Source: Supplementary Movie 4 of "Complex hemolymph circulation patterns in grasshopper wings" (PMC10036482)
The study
The authors inject fluorescent polystyrene particles (3 and 6 µm, neutrally buoyant) into the abdomen of live adult grasshoppers, Schistocerca americana, and film them by fluorescence microscopy to study how hemolymph (insect blood) moves in the wings and body. The insect is restrained at rest, with its wings spread between glass slides.

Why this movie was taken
It covers the wing tip, one of five wing regions compared. Left panel: forewing tip. Right panel: hindwing tip, with the leading edge and membrane region also in view. Greyscale; bright moving dots are particles carried in hemolymph. In both panels the wing tip is towards the left and the body towards the right. Labels mark the costa, subcosta and radius veins (right) and sensilla (left; faint white lines inside veins are branching nerves). Blue arrows are added annotations. Left: recorded at 10 fps, 442 frames, scale bar 200 µm. Right: 40 fps, 497 frames, scale bar hard to read (probably 800 µm). Stated playback is 30 fps for both, so the panels run at different speeds; no clock.

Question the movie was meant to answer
How do particles move through the veins at the tip of each wing, in what direction and with what pattern over time?

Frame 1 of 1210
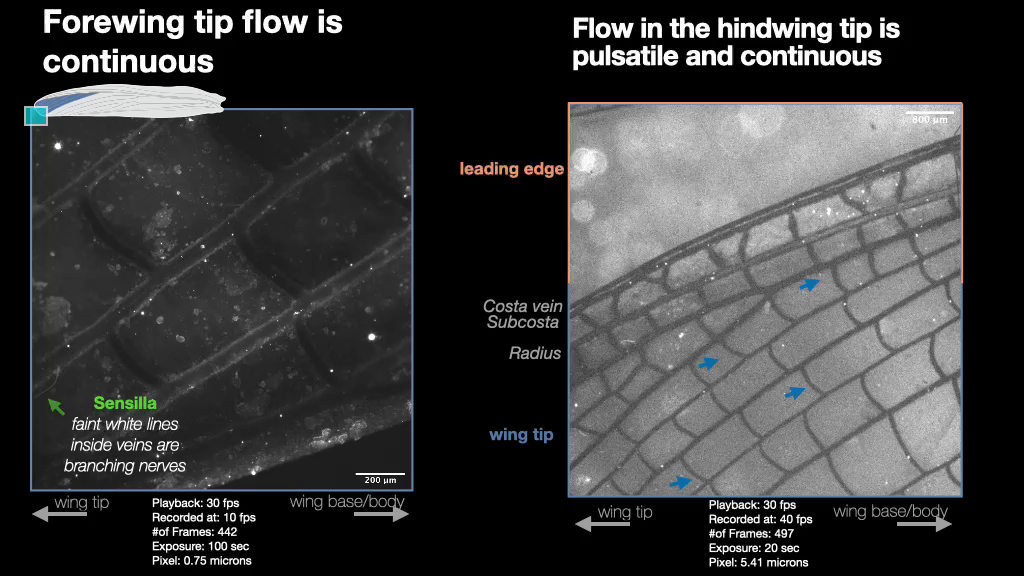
The grasshopper's wing tip is living tissue at the far end of an open circulation. Two thin cuticle sheets form the membrane, and between them run tubular veins, joined by cross-veins, that carry hemolymph and can also house nerves and air-filled tracheae. In insects generally, the dorsal vessel drives body circulation while thoracic wing hearts aspirate hemolymph from the wings, as either a circuit or a back-and-forth tide (PMC10113369). In a circuit it typically leaves the body along leading-edge veins and returns through more posterior ones, keeping sensory neurons supplied and cuticle hydrated. The tip is farthest from these pumps, so the experiment asks whether their pulses still reach it.

In the hindwing, bright dots lie along the leading-edge veins and in some veins behind them, so hemolymph has probably already carried particles here from the abdomen. The forewing has fewer, wider-spaced veins in this closer view, with faint lines inside them marked as nerves serving sensilla. Clustered bright spots over the membrane, outside the veins, are probably surface debris or autofluorescent cuticle rather than circulating tracer. The added arrows lie beside the hindwing's inner cross-veins, so they may pick out those cross-veins rather than a return route. One frame cannot show direction, speed or pulsing.

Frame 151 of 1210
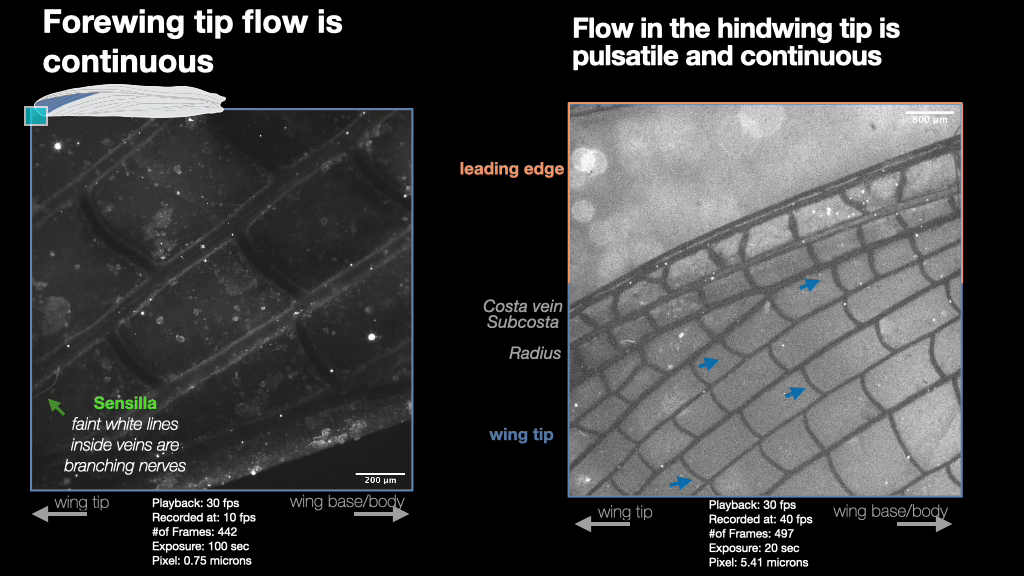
Hemolymph is flowing through the forewing tip, crossing from one long vein to the next and then turning toward the body. The recording is still at first and starts at about frame 61. One particle then leaves a cross-vein, turns into the long vein nearer the visible wing margin and runs baseward out of view by about frame 122, at roughly 0.1 mm/s. A second comes along the long vein farthest from that margin, turns down a cross-vein and enters the middle long vein by about frame 135, at nearly 0.09 mm/s. Neither reverses, and neither advances in shared surges. That is continuous flow down the wing's chord, so the dark cross-veins are open conduits.

Most forewing spots beside the veins stay put and are probably stuck tracer, debris or cuticle; only a few particles ride the flow.

The hindwing shows no transport at all. Its whole image, including background grain, is unchanged, so it is being held while the forewing plays and says nothing about its pumps.

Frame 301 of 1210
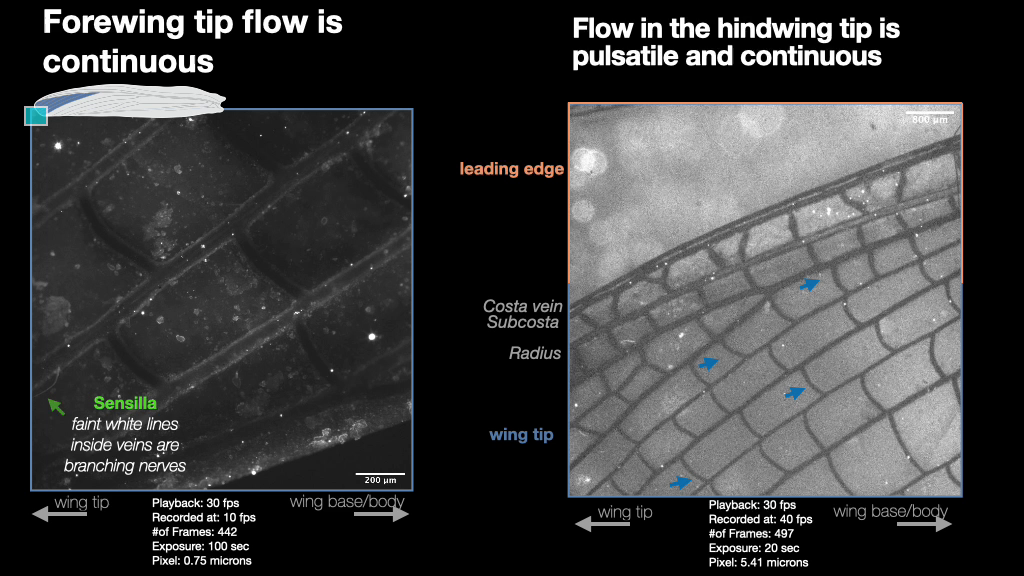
Hemolymph keeps flowing in the forewing tip, but its speed depends on where in the vein network a particle is. The particle already in the middle long vein moves baseward steadily, then slows at about frame 205 to roughly 0.01 mm/s, just after passing the junction where a cross-vein leads off toward the wing margin. Probably that branch takes part of the stream and leaves less flow in the vein beyond.

At the same time others run faster. From about frame 217 a new particle enters along the long vein farthest from the margin, turns down the same cross-vein as the first and reaches the middle vein by about frame 268, at about 0.14 mm/s. Another appears in the middle vein farther toward the body at about frame 238, near the mouth of another cross-vein, and runs baseward at about 0.1 mm/s before slowing. Because one particle crawls while others travel quickly, the slowing is local rather than a pause of the pump. No particle reverses.

The hindwing image is still held, so it adds nothing.

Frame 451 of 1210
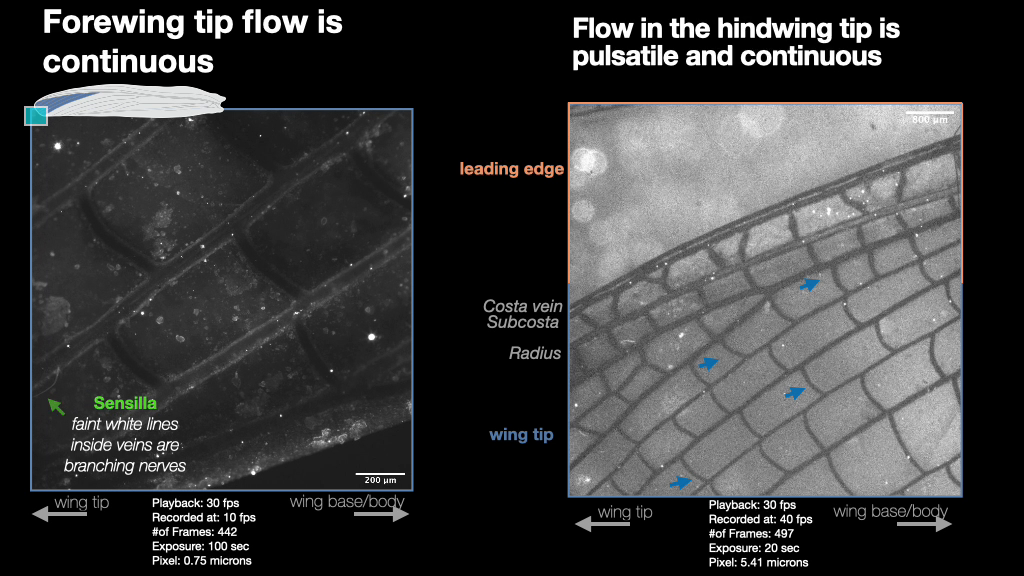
Hemolymph flow in the forewing tip continues toward the body, and the local pattern repeats. The first particle creeps along the middle long vein at about 0.01 mm/s until about frame 425, then speeds up to about 0.07 mm/s where another cross-vein joins. The particle following it through the middle vein slows in the same stretch where the first one slowed. Two particles passing at different times slow in one place, so the cause is probably how flow divides and rejoins at the junctions, although travel close to a wall or nerve could also slow them.

Farther toward the body, a third particle crawls and then stops at about frame 378. It has probably stuck to the vein wall, because another particle is still speeding along the same vein. Through all this no forewing particle reverses and no surge moves them together, as expected if pulses are damped by the time hemolymph reaches this region.

The hindwing is still a held image, so its pumps remain untested.

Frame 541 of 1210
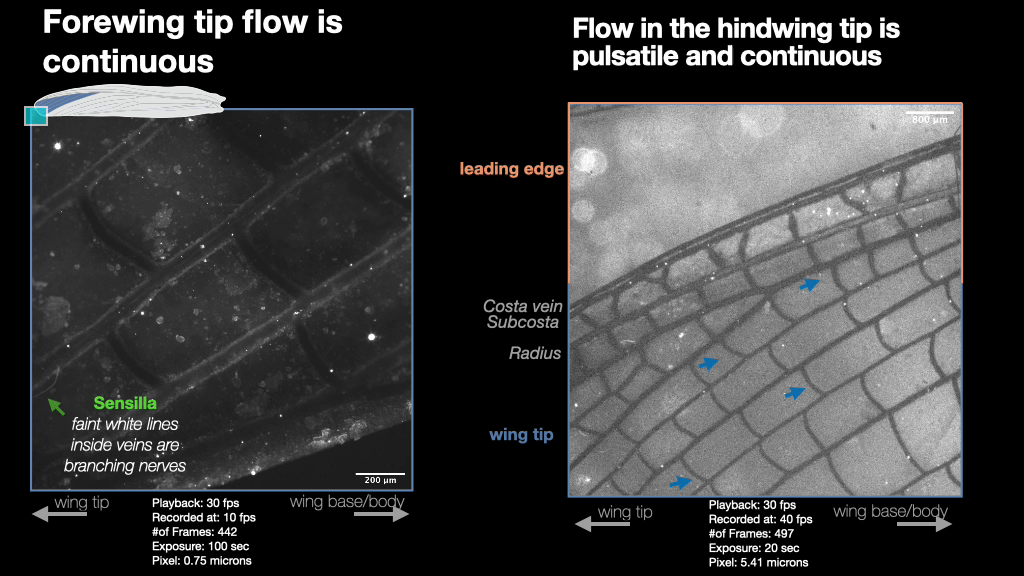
Hemolymph carries its last visible forewing tracer in this interval. The first particle runs quickly baseward along the middle long vein until about frame 465. The one behind it barely advances in the slow stretch between two cross-vein junctions, at about 0.006 mm/s. From about frame 475 another particle appears where a cross-vein meets the middle vein and also runs baseward. Slow and fast particles therefore share one vein at the same time, which again points to local differences in flow rather than a common pulse.

At about frame 503 every forewing particle stops at once, fast ones included, and nothing jitters afterward. The 442-frame recording that began near frame 61 has run out, so this is a held last image and not an arrest of the circulation. Over about 44 s of life, forewing flow was continuous, in one direction, and directed across the chord and then toward the body.

The hindwing has not yet begun to play.

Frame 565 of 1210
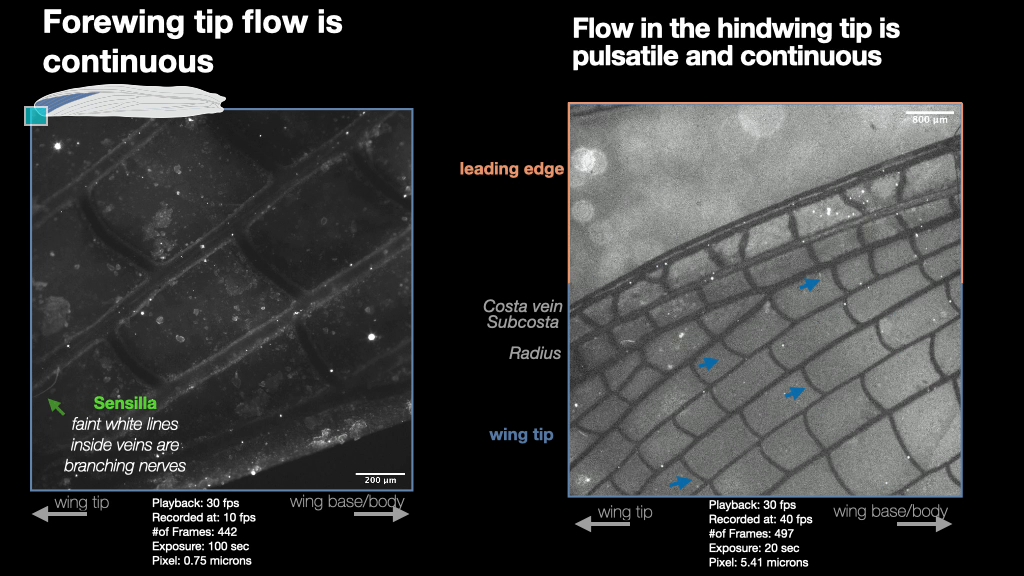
The system gives no new transport here. Forewing particles stay exactly where they stopped, as expected of a recording that has already ended. In the hindwing, particles in the leading-edge veins and inner veins remain beside the same cross-veins.

The hindwing view does darken and gain contrast at the end of this interval, but the empty background beyond the leading edge darkens too, so this is a playback change rather than hemolymph leaving or tracer being lost. It marks the start of the hindwing recording. At most a frame or two has played, well under 0.1 s of hindwing life, too little to see flow. The hindwing's stillness until now therefore does not argue against circulation.

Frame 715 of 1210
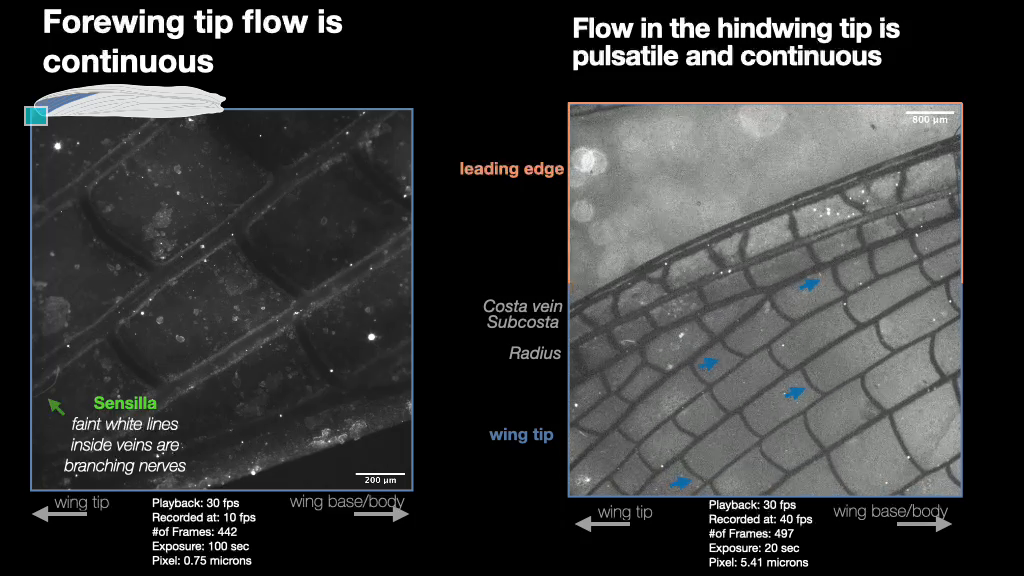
A pulse of hemolymph reaches the hindwing tip and moves two leading-edge veins in opposite directions. From about frame 605 to 645, roughly 1 s of hindwing life, particles in the vein along the leading margin, probably the costa, surge about 0.6 mm toward the tip. In the next long vein back, probably the subcosta although the labels do not settle it, particles spread along much of the view surge together toward the body, the fastest by about 1 mm at a little over 1 mm/s. Outgoing hemolymph in one vein is probably balanced by return in its neighbour, but suction from the wing base could also draw the second vein.

The pulse then relaxes. The marginal vein slips back slightly, while particles in the second vein drift tipward again, first quickly and then slowly. That partial reversal suggests compliant veins or tracheae storing and releasing volume. Before the pulse the second vein was already drifting slowly tipward, as if an earlier pulse was relaxing.

Farther back, by about frame 680, a particle moves down a cross-vein near the rearmost arrow, away from the leading edge. The bright clusters between the leading-edge cross-veins do not move and are adhered, cuticular or debris. The forewing is a held image.

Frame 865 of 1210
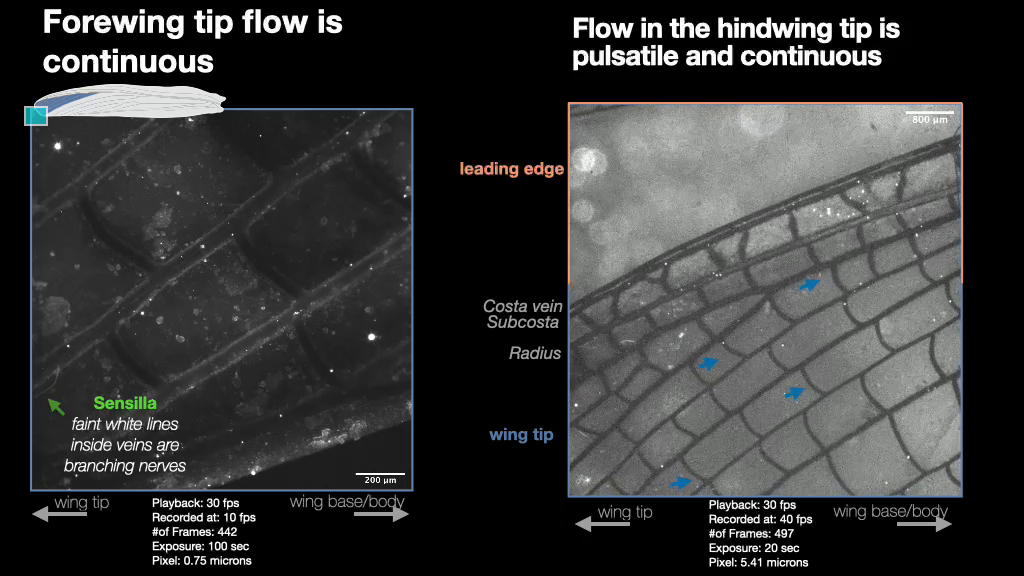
The hindwing tip is between pulses, and hemolymph in its veins behaves in three different ways. In the vein along the leading margin, particles stay almost exactly where the surge left them. In the next long vein back, particles that had been thrown toward the body now drift steadily tipward at about 0.1 mm/s, so much of the baseward stroke is being undone. The second vein is therefore tidal at this site, as reported for butterfly wing veins (PMC6987309), rather than a simple return line.

The cross-veins behind the leading edge keep draining in one direction. One particle runs down a cross-vein from about frame 745 to 805, at nearly 0.2 mm/s, and by about frame 840 others are descending three more, two of them beside arrows. All move away from the leading edge. They advance although no surge is occurring, which is the more continuous flow down the chord, probably driven by pressure stored from the pulse.

The clusters between the leading-edge cross-veins still do not move. The forewing is a held image and tells us nothing here.

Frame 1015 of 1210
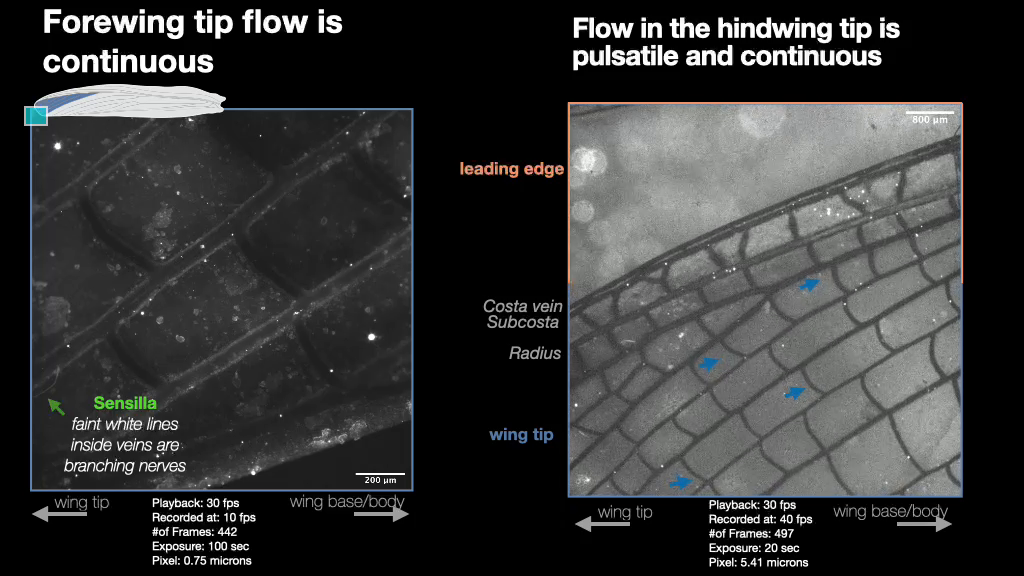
A second pulse reaches the hindwing tip, about 8.5 s after the first. Until about frame 943 the second long vein keeps drifting tipward while the marginal vein is still. Then, from about frame 944 to 985, particles in the marginal vein again surge tipward by about 0.5 mm, and those in the second vein surge toward the body by up to about 0.75 mm. Both directions repeat the first pulse, so this is a coordinated event and not stray particles. Two pulses do not establish a rhythm, but the interval would correspond to about seven per minute.

The second vein makes little headway toward the body. A particle that could be followed was about 0.4 mm nearer the tip when this pulse began than when the first one began. Most of its movement is to and fro.

Behind the leading edge, a single particle travels about 0.5 mm down the cross-vein near the arrow closest to the radius. Another descends a neighbouring cross-vein at over 0.2 mm/s and, on reaching the next long vein, creeps tipward. Neither jumps with the surge, so the pulse is largely smoothed out here. The inner veins therefore receive hemolymph from the leading edge, but a strong baseward stream in them is not visible. The forewing is a held image.

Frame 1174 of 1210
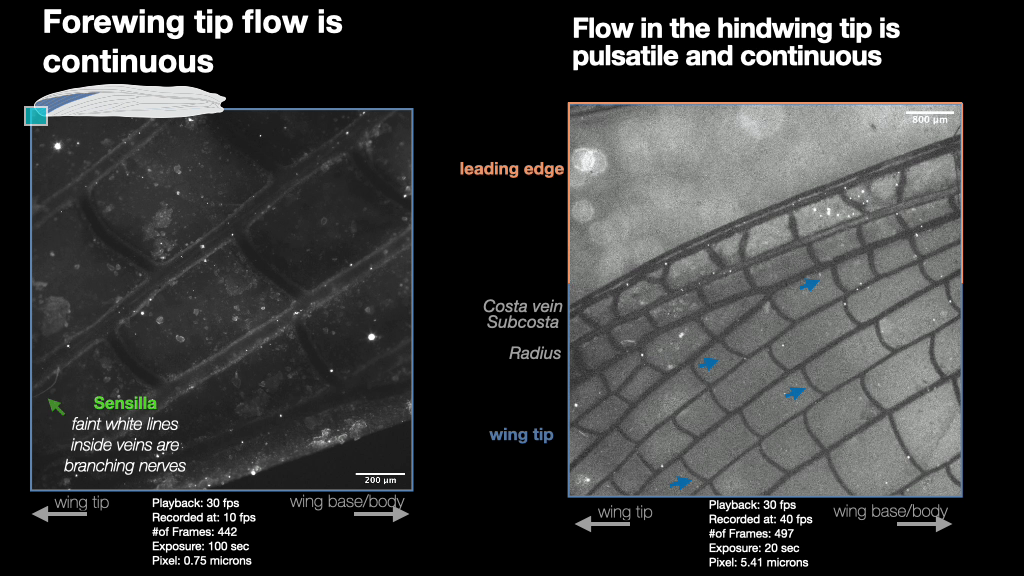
Hemolymph in the hindwing tip relaxes after the second pulse, as it did after the first. Particles in the second long vein drift back tipward at roughly 0.1 mm/s, while those in the marginal vein hardly move. The repeat supports a fast push followed by slow recoil. In a cross-vein on the tipward side a new particle starts moving away from the leading edge at about frame 1030, so drainage down the chord continues between pulses.

At about frame 1061 everything in the hindwing freezes, including the drifting particles and the background grain. The 497-frame recording that began just before frame 565 has ended, after about 12 s of hindwing life. The stillness from there on is a held last image, not pump arrest. The bright clusters between the leading-edge cross-veins held throughout, fitting adhered or cuticular material. The forewing is unchanged, because its recording ended earlier.

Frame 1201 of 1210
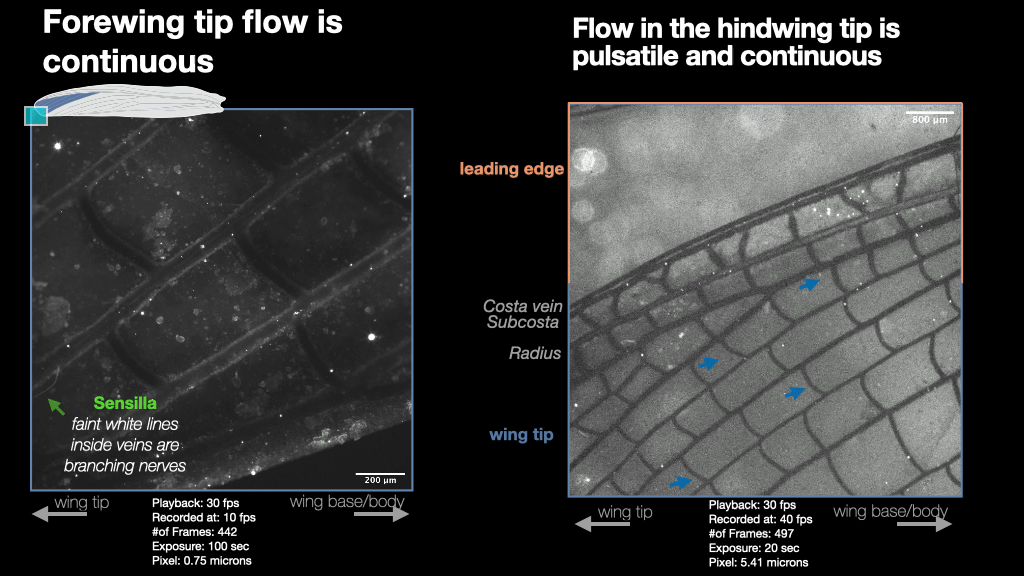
Hemolymph shows no further movement in either wing tip. Particles in the hindwing's second long vein, which were drifting tipward until the recording stopped, now keep exactly the same arrangement. Free particles and adhered ones are equally still, which fits a held last image much better than a pump pause, because the earlier intervals between pulses always showed drift in that vein. The forewing's spots and nerve traces are likewise fixed.

This ending therefore adds nothing about circulation. The evidence comes from the recordings themselves: steady one-way flow across the forewing tip and then toward the body, and in the hindwing two pulses in the leading-edge veins with steadier drainage through the cross-veins behind them.

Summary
A grasshopper wing is living tissue supplied by hemolymph in tubular veins. In insects generally, thoracic wing hearts aspirate hemolymph from the wing, as a circuit or a back-and-forth tide (PMC10113369). The tip is the far end of this system.

The two recordings play one after the other. The forewing runs from about frame 61 to 503 (about 44 s of life) while the hindwing is held; the hindwing runs from about frame 565 to 1061 (about 12 s) while the forewing is held. Stillness outside those spans says nothing about the pumps.

In the forewing, a few free particles pass from one long vein through cross-veins into the next, then move toward the body at about 0.01 to 0.14 mm/s. None reverses or surges with the others. In the hindwing, two pulses, at about frames 605–645 and 944–985, move hemolymph tipward in the marginal vein and baseward in the next long vein. Between them the marginal vein is nearly still and the second vein drifts back tipward. Cross-veins behind drain steadily away from the leading edge.

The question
The forewing tip carries continuous, one-way flow across the chord and then toward the body. The hindwing tip is pulsatile at the leading edge and more continuous behind it. Each pulse lasts about 1 s, and the two are about 8.5 s apart. The marginal vein, probably the costa, steps tipward by 0.5 to 0.6 mm per pulse. The second vein, probably the subcosta, moves baseward by up to about 1 mm and then largely returns, so it is tidal here. A particle followed between pulse onsets ended about 0.4 mm nearer the tip. Cross-vein particles move at roughly 0.1 to 0.3 mm/s without jumping at the second pulse.

This supports the titles. A strong baseward return in the hindwing's inner long veins was not seen: the few particles there creep, some tipward and some baseward. Two pulses cannot establish a regular rhythm, and the movie does not show which pump makes them.

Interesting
First, neighbouring leading-edge veins in the hindwing surge in opposite directions at the same time, and the second then recoils slowly. Compliant veins or tracheae might store volume and release it into the cross-veins between pulses. Confidence in the motion is high; in the cause it is low. Imaging tracheal width and the wing hearts together with the particles would test this.

Second, forewing particles slow in the same stretch of the middle vein, after a cross-vein leads off, and one speeds up where another joins. Flow dividing and rejoining at junctions would explain this, though particles near a wall or nerve also slow. Confidence is moderate. Denser tracer and vein cross-sections from micro-CT would allow flow to be balanced at each junction.

Third, bright spots cluster in the hindwing membrane between leading-edge cross-veins and never move. They could be tracer trapped outside the main veins, perhaps taken up by hemocytes, or debris or autofluorescent cuticle. Confidence that they are fixed is high; for any cause it is low. Imaging before injection and staining hemocytes afterwards would separate these.

